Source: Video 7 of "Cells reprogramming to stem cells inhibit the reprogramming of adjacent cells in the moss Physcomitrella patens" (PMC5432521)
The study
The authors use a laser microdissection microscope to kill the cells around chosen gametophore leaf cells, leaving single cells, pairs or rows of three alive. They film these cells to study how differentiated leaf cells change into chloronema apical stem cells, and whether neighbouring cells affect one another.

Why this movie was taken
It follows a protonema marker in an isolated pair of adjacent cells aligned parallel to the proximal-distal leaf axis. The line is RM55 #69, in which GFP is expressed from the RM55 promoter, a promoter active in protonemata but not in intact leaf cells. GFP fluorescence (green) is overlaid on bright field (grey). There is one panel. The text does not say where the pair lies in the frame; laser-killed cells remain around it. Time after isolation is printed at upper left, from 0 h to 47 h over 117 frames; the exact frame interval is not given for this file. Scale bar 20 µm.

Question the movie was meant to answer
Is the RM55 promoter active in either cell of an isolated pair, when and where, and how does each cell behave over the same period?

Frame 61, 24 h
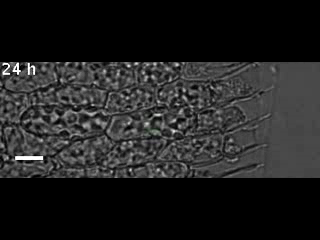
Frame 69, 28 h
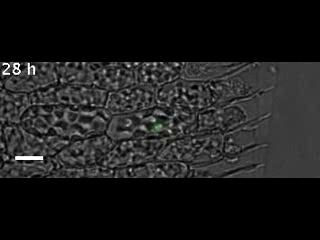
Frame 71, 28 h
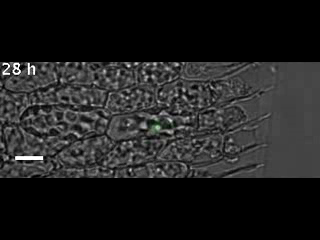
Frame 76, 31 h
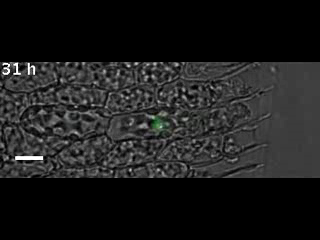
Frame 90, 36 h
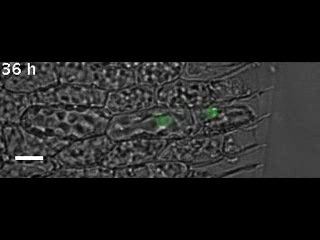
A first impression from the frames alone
Abrupt loss of the end wall and invasion of the dead neighbour after hours of slow bowing. Frames: the end wall creeps roughly 3 to 4 µm edgeward between about 16 and 29 h. It then disappears as a line within one image interval near 30 h, and wavy, roughly parallel striations occupy its site at 31 to 32 h. The dead cell's contents, fixed until then, rearrange together. Walls in adjoining rows stay sharp. Inference: a strained or enzymatically weakened wall yielded to turgor, or folded or tilted out of view, and the striations may be crumpled wall or membrane. This would be a burst-like start to outgrowth rather than a smooth start to tip growth. An outgrowth rising from another focal plane is the main alternative.

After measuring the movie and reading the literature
A moss cell's end wall shifts suddenly
In one of five usable movies, a moss leaf cell's end wall and its dead neighbour's contents crept outward faster and faster for many hours and then jumped between two pictures, after which the wall line was lost, but a single focal plane cannot show whether the wall tore, moved or was slipped past.

What is missing comes first: nothing here tests tearing. That needs depth stacks with wall and membrane stains, which this single-plane movie cannot supply, and the full pattern is seen in one cell, 1 of 5 usable movies.

An isolated moss leaf cell that is to become a chloronema stem cell has to get out of its old wall. Here the responding cell faces a dead neighbour that opens onto the cut leaf edge.

From about 16 h its end wall crept edgeward, slowly and then faster, about 4.5 µm in all. The dead contents were not fixed, as the first reader thought; they were pushed along. Between frames 75 and 76, near 30.5 h, the dead contents jumped about 2 µm and the distal remnant also moved sideways. Correlation fell to -0.10 at the wall and 0.13 in the remnant while the rows on both sides stayed at 0.98 or better. The living cells changed by no more than usual. So this is neither a refocus of the whole field nor a time gap, although the Methods allow plane selection and realignment.

Several measurements weaken 'loss within one interval'. Wall plus adjoining contents could still be matched after a 3.3 px shift (0.63 against at most 0.37 by chance). A dark trough faded over frames 77 to 80. Correlation had begun to fall two intervals earlier and fell again at 80-81. A ramp with a large step describes it better.

Afterwards division left one daughter nucleus beyond the old wall and a cross line close to the wall's earlier place. The cell lived, so it did not burst open.

The best reading is that the emerging tip loaded the end wall until wall or attachment yielded. Joint accelerating displacement is seen; pressure and yielding are inferred. Bypass is the strong rival: in Video 5 an outgrowth appears beyond an end wall that stays visible. Of four usable other movies none repeats the full pattern: Videos 6 and 2 are gradual and Video 3 shows a fading wall and a smaller step. A role for the nearby cut edge would be speculation.

The source paper reports tip growth but, in the passages and Figs 1, 3 and 5 checked, not how the end wall is passed; Fig. 5b skips these hours. The nearest other paper opened, PMC5290140, describes protrusion near 30 h in excised leaves. What remains as new is the timed creep and jump of one wall. The searches were limited to titles and abstracts. Stained depth stacks every few minutes from 26 to 32 h would decide.

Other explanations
1) Outgrowth passed over, under or through a small breach of the end wall, hiding or tilting it (about 33%). For: Video 5; dead contents pushed sideways in rows; the cross line from about frame 85-86 is near the wall's unstrained place and could be the old wall seen again, although its timing with division fits a septum. Against: long joint creep, simultaneous change over 45 µm.
2) Detachment or settling of the dead remnant, the living wall only displaced (about 9%). For: coherent shift of remnant; wall plus proximal patch still matches after a 3.3 px shift. Against: line is gone by frame 80 and the site stays active.
3) Plane selection, StackReg realignment, splice or missing frames (about 3%). Methods allow plane switching in RM lines, but adjoining rows stay at 0.98-0.99 and living cells change as usual. Field-wide steps are visible to the same method in Videos 2 and 3 (frames 51, 63).

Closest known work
Nearest opened: PMC5290140 (passages): leaf cells facing a cut protrude and divide about 30 h after excision; cites WOX13L genes as required for tip-growth initiation. Same process; the passages read give no account of how the wall is passed. PMC5432521 (source, passages): same cells, same silence. What is left as new: the timed creep and jump of one end wall and its dead neighbour. Not opened, openings only: PMC5431147 (tip-growing plant cells, moss protonemata included, in artificial gaps); PMC6167358 and PMC4512043 (intrusive fibre growth); PMC3414840 (wall-yield model).

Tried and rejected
Whole-field jump, drift and missing frames: rejected. A living front leaping about 20 µm at once: not claimed, because pushed dead contents also lower correlation. Automatic front tracker: unreliable after division in all movies. Elastic recoil to x about 193: not separable from the new septum. Lateral shrinkage of the responding cell: none evident in side-wall kymographs, not measured to sub-pixel. End-wall tracking after frame 75 was clamped to a 2.5 px window and is not a position measurement.

